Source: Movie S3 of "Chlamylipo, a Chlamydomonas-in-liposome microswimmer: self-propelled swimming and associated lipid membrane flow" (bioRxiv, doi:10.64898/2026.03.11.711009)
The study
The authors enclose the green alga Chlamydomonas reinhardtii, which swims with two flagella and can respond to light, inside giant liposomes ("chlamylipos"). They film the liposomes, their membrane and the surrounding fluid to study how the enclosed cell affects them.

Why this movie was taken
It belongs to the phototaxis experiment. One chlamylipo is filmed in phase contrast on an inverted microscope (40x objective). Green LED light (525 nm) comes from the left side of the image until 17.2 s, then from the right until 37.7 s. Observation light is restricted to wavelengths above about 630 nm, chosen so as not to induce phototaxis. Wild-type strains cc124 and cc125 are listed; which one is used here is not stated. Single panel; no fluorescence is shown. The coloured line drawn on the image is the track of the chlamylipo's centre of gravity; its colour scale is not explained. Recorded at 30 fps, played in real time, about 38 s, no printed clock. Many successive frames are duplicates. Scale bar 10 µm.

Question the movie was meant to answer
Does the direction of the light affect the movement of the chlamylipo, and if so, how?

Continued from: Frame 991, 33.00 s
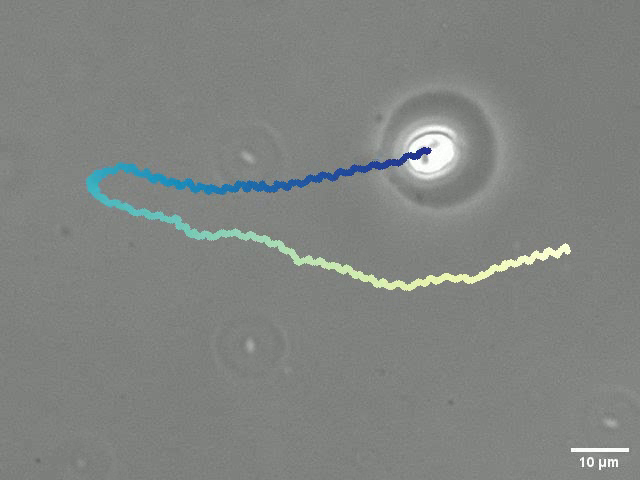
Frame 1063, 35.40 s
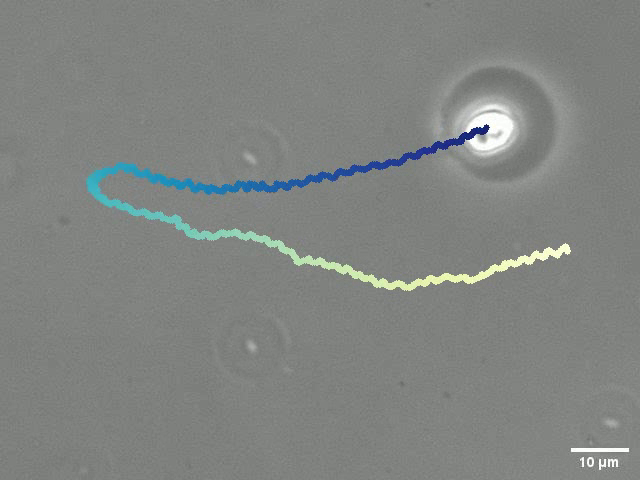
The enclosed cell keeps its liposome moving toward the new source, about 11 µm in 2.4 s (4.7 µm/s), and has now recovered nearly 70 µm since the U-turn. Its course, however, runs 20–25° off the light axis, slightly worse than before. After about 7 s without correction, steering may be tolerating this error, or the light may arrive a little obliquely. The cell's long axis repeatedly tilts along this path, and its internal features keep rearranging, consistent with continued rolling. Background particles barely shift, so drift does not explain the run.

The membrane gives a better clue here. From about 33.0 to 34.4 s one dark spot can be followed along the rim from a flank, past the rear pole and some way up the other side, about 14 µm at roughly 10 µm/s. Meanwhile a second spot stays beside the opposite rear flank. If both are bound to the membrane, it is not turning as a rigid shell; lipid is flowing past the rear, probably driven by the cell's flagella. The stationary spot may instead be tethered just outside, which would leave rotation possible. Both fade afterward. The liposome's flanks also keep swelling slightly twice per roll, as beating flagella pressing on them would.

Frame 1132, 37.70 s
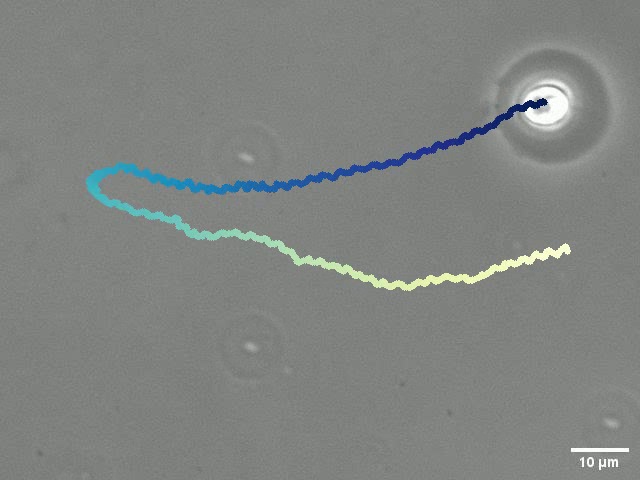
The enclosed cell finally brings its liposome back toward the light axis, the correction missing from my last few notes. Until about 36.5 s the course veers further, to some 30–35°. It then bends to within roughly 10°, still at nearly 5 µm/s. The cell's long axis tilts along the veer at 36.17 s and lies near the light axis afterward, so the load again follows its driver. The realignment weakens my suggestion of oblique light and favours loose, delayed steering.

A dark rim spot slides continuously from one flank, past the rear pole to the other side, about 15 µm in 1.9 s (8 µm/s). A second spot goes ahead of it from about 36.6 s, in the same sense and at a similar pace. Travel past the pole fits circulating lipid flow or membrane rotation better than simple rearward collection.

Nearly 80 µm of return under reversed light strongly supports positive phototaxis surviving enclosure, though this remains one vesicle and one switch.

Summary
A Chlamydomonas cell sealed in a 20 µm liposome steers toward light and takes the vesicle with it. Its flagella probably drive enclosed fluid and membrane, passing thrust outside. Individual strokes are not resolved and the vesicle stays nearly round. However, its flanks swell by about 0.1 µm twice per roll of the cell, as flagella pressing on them would do, and spots slide along its rear rim.

With light from the left (0–17.2 s), the cell carries the liposome about 80 µm lightward at nearly 5 µm/s, veering up to about 45° off the light axis and realigning (near 12.6 and 15.4 s). Its tilt, internal features and the track's zigzag repeat about 1.9 times a second, so it is probably rolling, which in free cells lets the eyespot scan for light.

From about half a second after the light switches, the vesicle slows to under 2 µm/s and turns. The cell looks round at 19.00 s, suggesting a turn through depth. By 22.8 s it is heading toward the new source, and it returns nearly 80 µm by 37.7 s, at a similar speed, with another late realignment after 36.5 s.

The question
Yes for this vesicle: light direction sets its travel direction, toward the source. The liposome moves left under left light (0.00 to about 17 s), makes a U-turn after the switch (19.00–22.80 s), and moves right under right light until the end (28.00 and 37.70 s). Near-stationary background objects argue against drift, and the turn's timing and persistence argue against chance.

This movie alone shows one vesicle and one switch, with no dark or non-phototactic control. Companion movies help: the same vesicle goes back and forth through about 15 reversals as the light is switched, and a liposome holding a paralysed pf18 cell stays put, so active flagella are needed. Generality across vesicles still rests on other data. The strain is unstated, and phototactic sign varies with conditions, so the positive response does not identify it.

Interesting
1. Enclosure slows travel far more than rolling. The vesicle moves at about 5 µm/s, against 40–70 µm/s for apparently free neighbours, yet the cell still rolls near 1.9 Hz, within the 1.5–2.5 Hz of free cells (PMC7616094). Thrust may transmit poorly while eyespot scanning survives. Confidence: good for the rates, moderate for the meaning. Test: high-speed imaging of flagella and eyespot across vesicle sizes.

2. Steering is loose. The U-turn takes several seconds and off-axis errors can last for many rolls. Vesicle drag or confinement may slow reorientation, or the cell may tolerate errors. Confidence: good for the pattern, low for the cause. Test: repeated switches on enclosed and free cells, with three-dimensional tracking.

3. The membrane moves. Dark spots keep almost entirely to the rear half of the rim, shift to the new rear during the U-turn, and slide past the rear pole at roughly 8–10 µm/s (33.0–34.4 and 35.8–37.7 s), mostly in the same rotational sense on both legs. One spot stayed put while another slid by, which favours lipid flow over a rigidly turning shell. Confidence: moderate for the sliding, low for the cause, because the spots may be loosely held particles. Test: track labelled lipid domains and tracer beads, comparing immotile enclosed cells.

